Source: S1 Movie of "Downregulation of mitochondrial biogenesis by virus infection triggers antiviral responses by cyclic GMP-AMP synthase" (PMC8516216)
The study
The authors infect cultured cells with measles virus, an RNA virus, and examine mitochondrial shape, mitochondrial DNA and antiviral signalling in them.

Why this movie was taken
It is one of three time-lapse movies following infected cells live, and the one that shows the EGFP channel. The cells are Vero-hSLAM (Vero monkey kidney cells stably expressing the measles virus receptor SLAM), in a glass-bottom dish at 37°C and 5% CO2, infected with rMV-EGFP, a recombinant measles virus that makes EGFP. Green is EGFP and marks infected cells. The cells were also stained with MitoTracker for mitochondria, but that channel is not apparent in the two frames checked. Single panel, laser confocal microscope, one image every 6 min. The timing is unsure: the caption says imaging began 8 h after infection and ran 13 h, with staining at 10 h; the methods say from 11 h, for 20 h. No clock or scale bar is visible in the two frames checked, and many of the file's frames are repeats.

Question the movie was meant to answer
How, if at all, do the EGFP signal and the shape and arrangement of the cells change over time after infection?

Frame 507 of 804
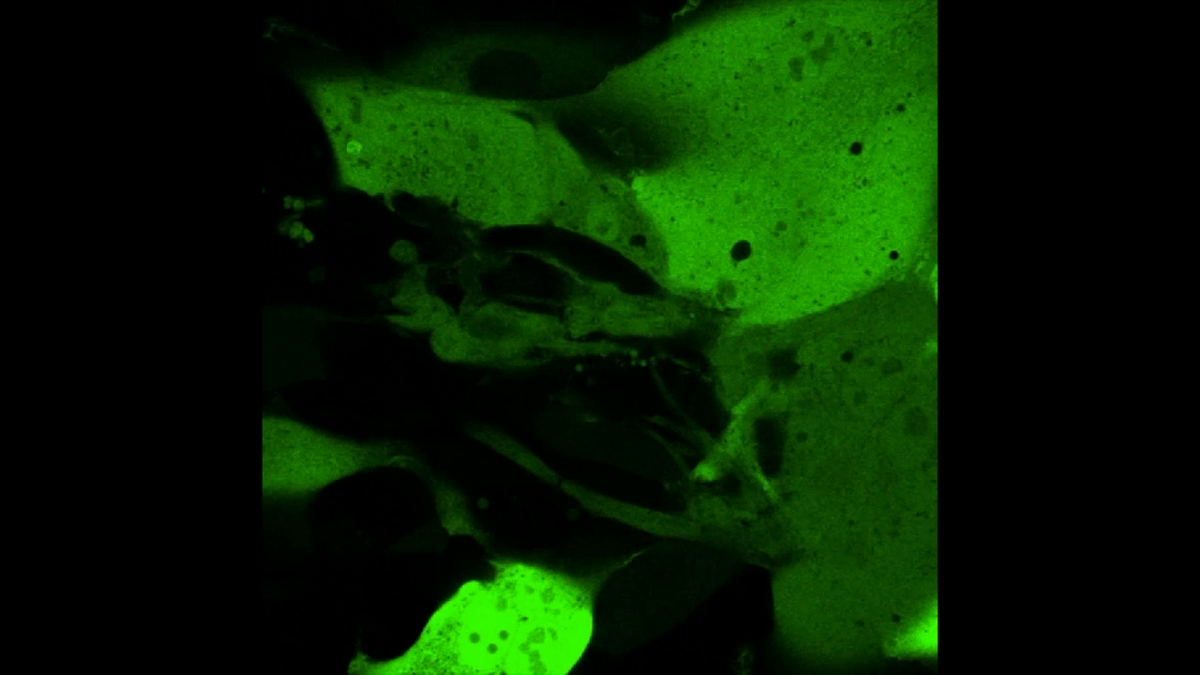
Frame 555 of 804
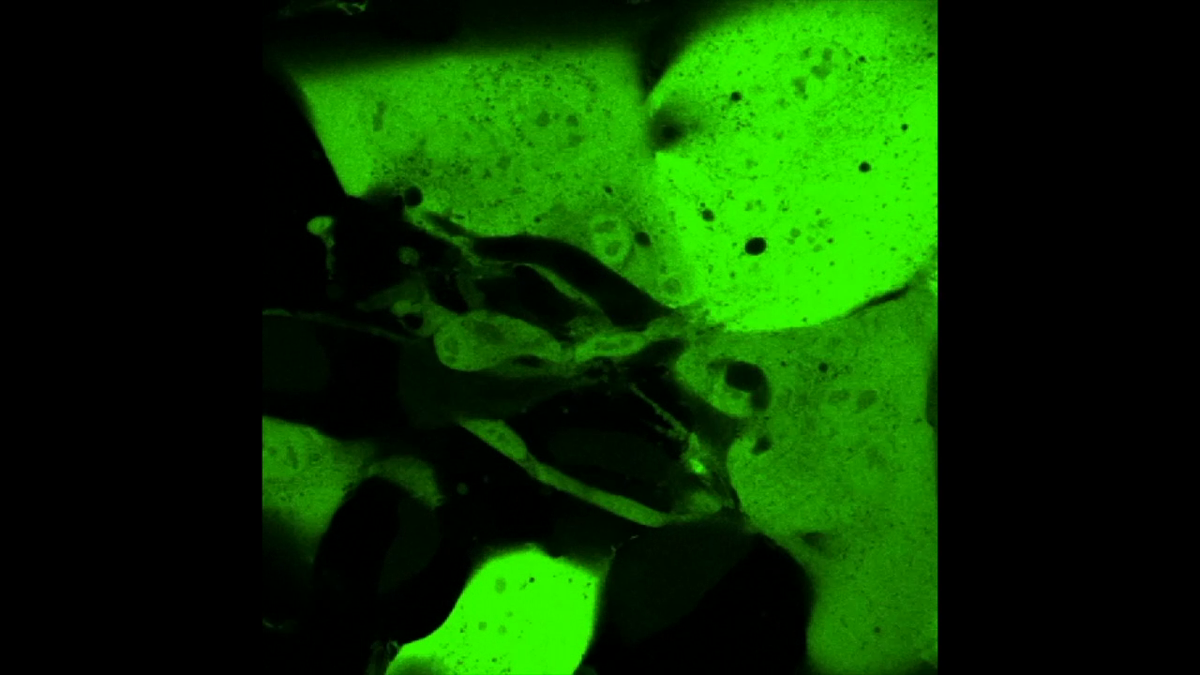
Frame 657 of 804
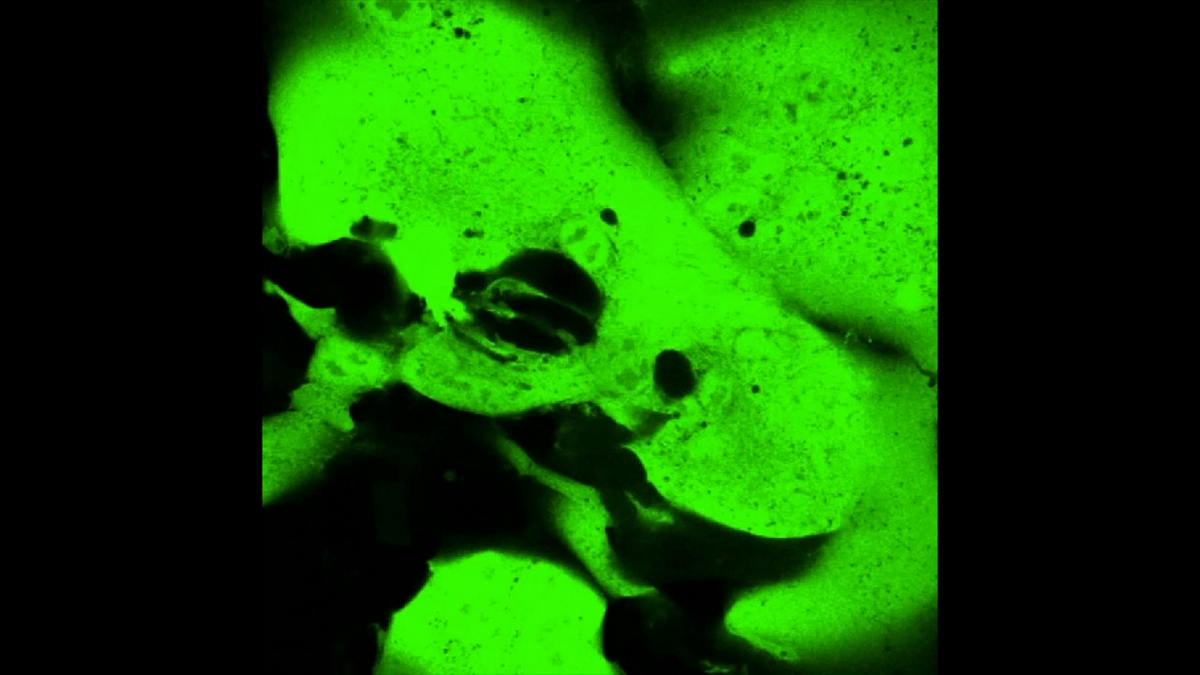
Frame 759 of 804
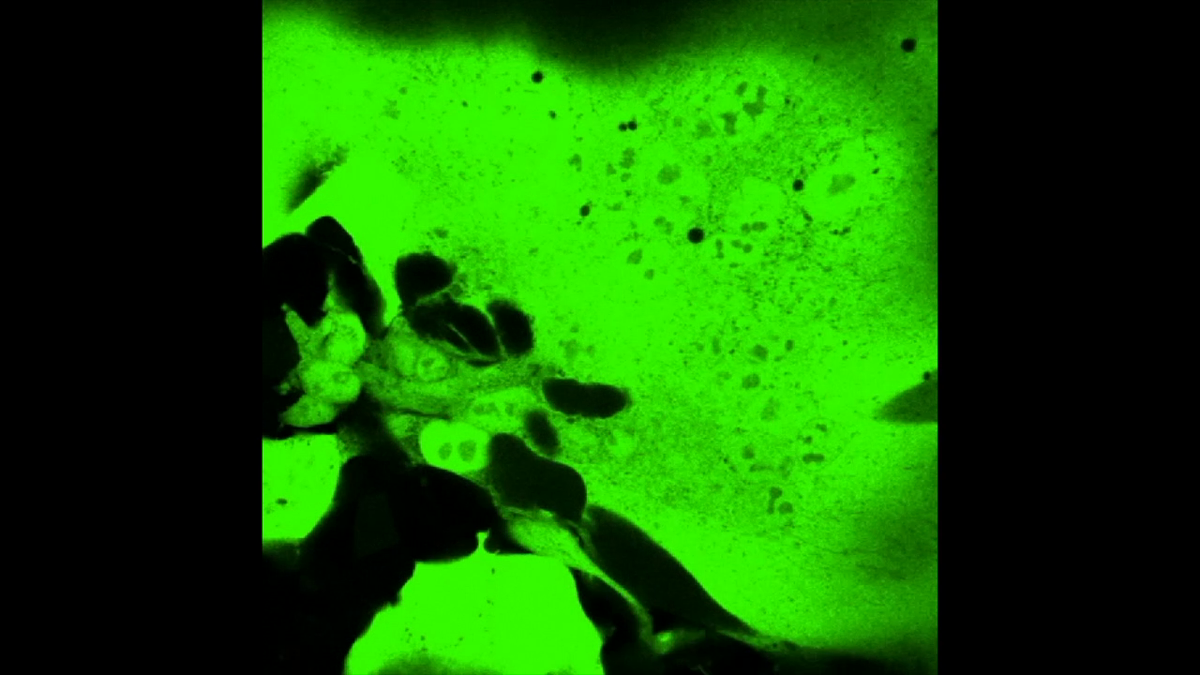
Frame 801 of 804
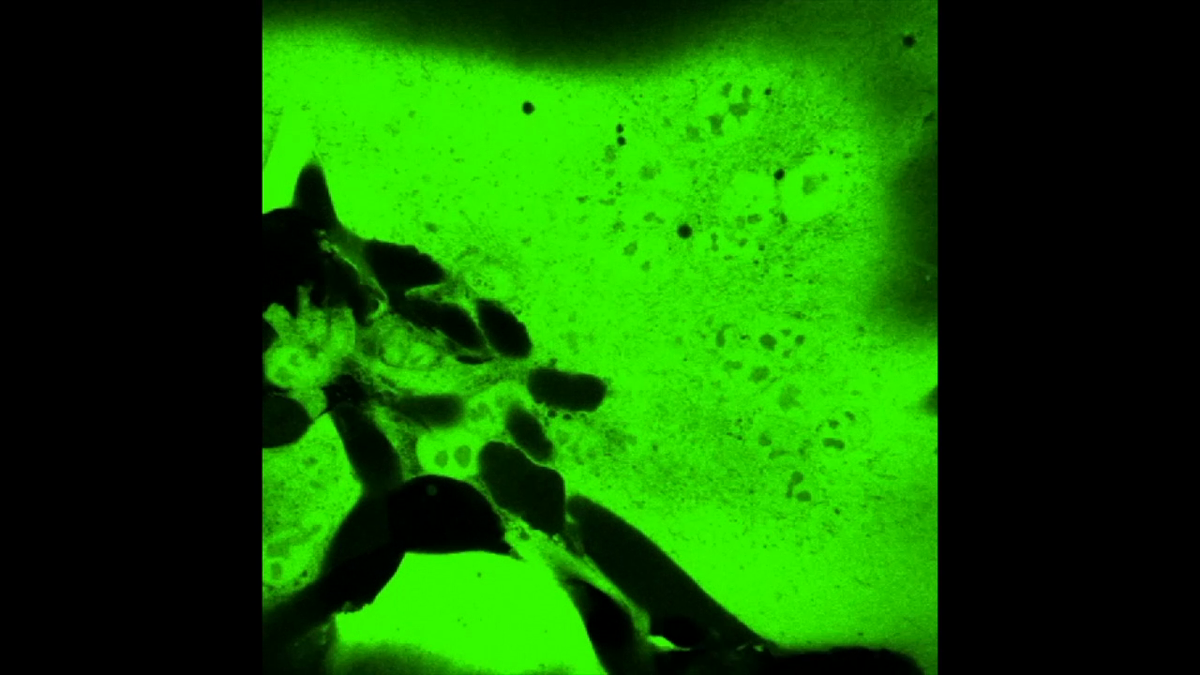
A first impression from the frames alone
Unfused cells survive engulfed within the syncytium as shrinking, sharply bounded islands. Seen: the sheet closes around dark cells, which become compact, smooth-edged islands and stay EGFP-free to the end despite contact on most sides with strongly expressing syncytium. Most contain stained mitochondria in the companion recording (earlier notes), so they are cells rather than gaps. Established: the stable line should carry SLAM, although expression can vary. Inference: low SLAM, altered membrane or cortex, or an acquired antiviral state could protect them. Their shrinking footprint suggests compression or extrusion above the focal plane.

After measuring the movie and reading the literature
Unfused cells persist beside a measles giant cell
In one field, five mitochondria-containing cells or cell parts are still free of the virus's green marker at the end although giant fused cells lie along most of their visible edge; one of them was followed for about 2.9 hours in that state.

The key tests are missing: there is no z-stack, SLAM label, viability dye, later recording or second field. The movie can therefore show that cells stayed unfused, but not why, whether they are truly engulfed, or whether they would have fused later.

Measles syncytia grow when infected cells fuse with neighbours, and EGFP then pours into the newcomer. At frame 801, 5 of 12 hand-seeded dark areas are compact, contain MitoTracker and have bright syncytium within 14 px along 0.85-1.00 of their edge, with inner EGFP of only 18-32. One has no MitoTracker and may be a gap; six were not cleanly separable. Just one of the five was timed: about 2.9 h from frame 627, with 0.80-0.99 of its ring bright and its interior at 21-34 against 162-195 outside. That residue resembles stray light in a vacuole. The companion movie is another channel of the same field, not a repeat.

Fusion is visible when it happens. Three clean dark cells filled in one to two images. Measured in the same way, these had syncytium along 0.31-0.45 of their edge beforehand, against 1.00 for the five unfused areas (threshold 60). Wide apparent contact therefore does not force prompt fusion. But the comparison is biased: unfused cells become surrounded because they did not fuse, and they were measured when the sheet was largest and brightest. One converting cell also had bright syncytium along 0.44 of its edge, so the groups are less separate than my first measure implied.

Other results go against the first reader. The timed island grew from 1583 to 2593 px; only the cluster shrank, from 10,340 to about 7,900. By 801 that cluster joins the outer dark area, so enclosure to the end is not general. The timed island appears from within green sheet, as a cell entering the focal plane would. MitoTracker loaded beforehand does not prove survival.

Low SLAM is untested. An interferon-driven state is unlikely, since Vero cells are generally known not to make type I interferon. Green sheets and small syncytia also lie together for hours before joining, so slow fusion is common in this dish and chance waiting explains much.

The paper shows uninfected neighbours but does not follow enclosed ones, and its authors did not study syncytium kinetics. IFITM work is the nearest opened precedent for cell-state limits on viral fusion. What remains is a modest single-field case: five unfused cells or parts, one timed, cause unknown.

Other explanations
1. Waiting time plus survivor bias (about 0.45): all cells would fuse eventually and the film ends first. For: conversions continue to 771; green sheets and small syncytia also stay apart for hours; only 1 of 5 islands is timed. Against: wide apparent contact of the 5, itself confounded.

2. Z-layering (about 0.4 as a contributor; not exclusive). For: the timed island emerges within green sheet and grows; the cluster outline changes abruptly at 669-675. Against: its mitochondria are sharp, so a real cell is in the plane; there is no global focus jump.

3. Gaps or vacuoles (about 0.05 for the 5; likely for small round holes and possible for (533,438), which has no MitoTracker). Against for the 5: mitochondria.

4. Fused but EGFP excluded (<0.05). Against: converted cells fill throughout within about 12 min.

5. Low receptor, altered cortex, or dying cells (about 0.2, 0.1, 0.1): untested.

6. Acquired antiviral state (about 0.05). Vero cells are generally known not to make type I interferon, so this is weak, though not excluded.

7. Live cell-in-cell uptake (about 0.05): needs z-stacks.

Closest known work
Nearest opened: PMC3554583 (by passages). IFITM1 in either partner strongly reduces fusion by several viral proteins. Same: a cell's membrane state can limit syncytium formation. Differs: other viruses, engineered expression, no enclosed cells; one envelope (10A1 MLV) was not significantly affected.

PMC8516216 (by passages): same experiment; mentions contiguous uninfected cells, none followed.

PMC6723339 (opened; word search found no match, abstract read): BST2 overexpression reduces measles syncytium expansion, acting on viral glycoproteins.

PMC5823155 (opened; only a short record, no match): quantitative HIV cell fusion.

PMC11426520 (abstract only, not opened): measles and Nipah syncytia and STING.

Left as new: only a live, single-field description of unfused cells remaining among measles syncytia. Nine title-and-abstract searches found no description of it; that is weak evidence of absence. That neighbours may stay unfused is general virology, from background knowledge rather than a cited paper.

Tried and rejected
A check compared contact using rings around the EGFP-rise region, which may lie inside a converted cell's own dim margin; it was not matched to a check. A check repeats it with one definition for both groups. The gap remains, but one value is nearer than a check suggested (cell 312,600: 0.44 bright edge within 14 px, and 461,446 had 0.41 earlier).

Watershed in a check merged or mis-split six of the twelve seeded areas; these were not counted.

Cluster tracking at threshold 100 merged with the outer dark area; a check areas are used. Earlier tracking of the timed island merged with open background before 627.

The automatic EGFP-jump search returned 64 events including sheet edges and focus changes, so it gives no fusion rate. No survival analysis was possible.

A refocus at 669-675 was checked: sharpness 23.9 to 24.8, no global jump; mean red rises slightly, so fading does not explain the result.

An earlier draft said ten searches; the count is nine.

